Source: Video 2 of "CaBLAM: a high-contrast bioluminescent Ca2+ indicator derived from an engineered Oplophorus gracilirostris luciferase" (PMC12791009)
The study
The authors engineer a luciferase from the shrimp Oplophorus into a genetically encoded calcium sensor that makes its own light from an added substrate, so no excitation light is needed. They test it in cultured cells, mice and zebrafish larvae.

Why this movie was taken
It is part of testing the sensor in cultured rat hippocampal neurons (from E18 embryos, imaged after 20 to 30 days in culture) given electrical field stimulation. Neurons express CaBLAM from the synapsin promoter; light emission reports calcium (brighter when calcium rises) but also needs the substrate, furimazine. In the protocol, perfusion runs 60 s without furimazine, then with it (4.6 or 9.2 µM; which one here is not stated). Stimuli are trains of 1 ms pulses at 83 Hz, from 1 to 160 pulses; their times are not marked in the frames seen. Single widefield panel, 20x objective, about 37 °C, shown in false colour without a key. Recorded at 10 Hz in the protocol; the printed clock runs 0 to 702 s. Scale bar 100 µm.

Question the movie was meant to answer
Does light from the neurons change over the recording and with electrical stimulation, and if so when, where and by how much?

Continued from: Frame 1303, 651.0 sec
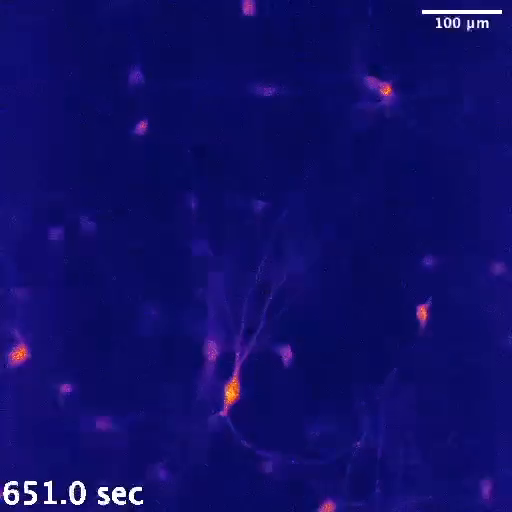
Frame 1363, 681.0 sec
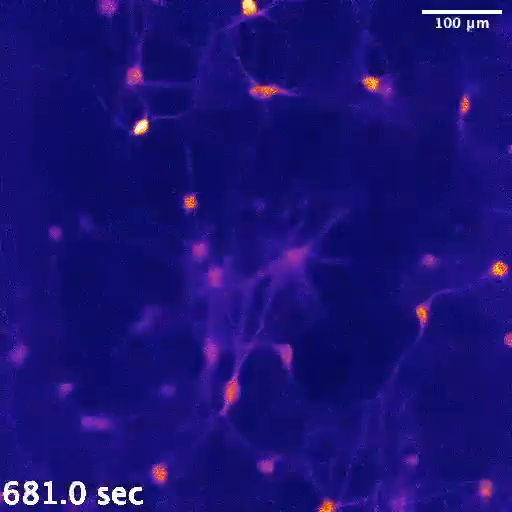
The neurons complete their earlier recovery, then most raise calcium together an eighth time, while the slowest cells lose light instead. Up to 673.5 s the right-hand neighbour clears to a faint glow and the left-edge cell fades steadily; the spindle-shaped soma barely changes, and the soma beside the fork's base slowly brightens. By 675 to 676.5 s, on the 40 s schedule, the upper-left somata, top-edge cell, right-hand neighbour, bottom-edge neuron and the branched and multipolar cells in the haze light strongly, and many stay lit at 681 s.

The spindle-shaped soma shows no such rise. It dims by about a quarter on the display from 676 to 681 s, although blurring makes its probable axon harder to trace just then. The soma beside the fork's base and the left-edge cell also step down at the train. In the upper-right pair, the slow cell dims as its partner lights.

Because neighbours still respond, a culture-wide loss of stimulus or substrate is unlikely. Failed spiking, through sodium-channel inactivation or injury, would explain the missing rise but not a drop at that moment. Local furimazine depletion, CaBLAM inactivation or a sudden increase in calcium removal could explain the drop; light alone does not decide between them.

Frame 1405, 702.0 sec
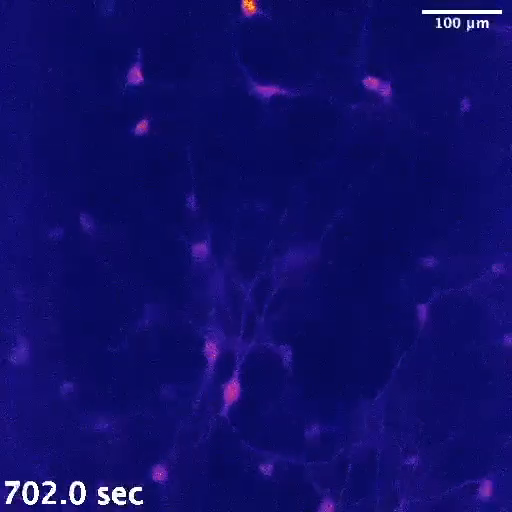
The neurons that responded to the eighth train clear calcium over roughly 20 s, again at different rates. The multipolar cell in the haze beyond the fork loses most of its signal by 684 to 687 s, as does the branched cell near it, and the right-hand neighbour fades to a faint glow by about 692 s. The bright upper-left soma stays strongly lit to about 696 s before falling, while the top-edge cell is still well raised at 702 s.

The spindle-shaped neuron continues to dim to about 693 s and then holds at the glow it had before any strong response, with its dendrites and probable axon still faintly traceable. Its soma has therefore either regained resting calcium or lost light output at a calcium level that is still raised. The soma beside the fork's base stays steady at several times its original glow, so lasting calcium elevation remains likely there. In both, the persistent glow shows that some substrate and working CaBLAM remain, so total luciferase failure is unlikely.

The recording ends before another train would be due, near 715 s.

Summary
CaBLAM makes light in these neurons only once furimazine arrives, and calcium then sets how bright that light is. The culture stays dark until about 93 s, then climbs to a nearly steady glow by about 160 s. A weak shared rise at 351 s is followed by eight stronger ones, near 392, 432, 472, 513, 552, 593, 634 and 675 s. Peaks grow steeply up to the fourth; after that the responses mainly lengthen, with dendrites, probable axons and dim cells joining the somata. Action potentials probably opened calcium channels, with pumps, ER and mitochondria then clearing the load. Early responses fade within seconds and the fifth over about 15 to 20 s; after the sixth, several cells stay bright for more than 30 s. The spindle-shaped soma stays raised from the sixth train, then steps down just after the seventh and eighth to its original glow. That weakens a reading of lasting somatic calcium elevation there.

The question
Partly. Light clearly changes: a substrate-dependent glow begins at about 93 s, some 33 s after the planned switch, followed by abrupt shared rises, weakly at 351 s and strongly from 391.5 s. They involve somata and neurites across the field, to differing degrees. The regular spacing of about 40 s strongly suggests imposed trains, but stimulus times and pulse numbers are unmarked, so the link is inferred and no dose response or single-pulse sensitivity can be given. No shared rise was detected between 160 s and 351 s; whether stimuli were given then is unknown. The amount is only relative: peaks grow to about the fourth response and durations to the seventh and eighth, but the display lacks a key and the brightest soma reaches or nears its upper limit.

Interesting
1. Recovery slows sharply between the fifth and sixth responses, and only in some cells at first. Their clearance may have been overwhelmed, with mitochondria slowly returning calcium. The change is clear; the cause is uncertain. Test: repeat equal trains while blocking mitochondrial uptake or sodium-calcium exchange.

2. Several slow cells, including the spindle-shaped soma, lose light at the eighth train while their neighbours respond strongly; the spindle-shaped soma also stepped down after the seventh. Spike failure alone would not explain a drop. Local furimazine depletion, CaBLAM inactivation or sudden calcium removal could. The steps are clear; the cause is open. Test: record voltage and a red fluorescent calcium indicator together, and vary furimazine.

3. Cells end in different states. Over the last 5 s many upper somata, the soma beside the base of the fork and many neurites exceed their 360 to 390 s brightness, while the spindle-shaped, right-hand and left-edge cells are near it. Calcium may be persisting in the first group; in the second, recovery and lost light output cannot be told apart. Confidence is moderate, given compression. Test: extend the recording, add a viability dye, then measure each cell's maximum light with ionomycin and fresh substrate.

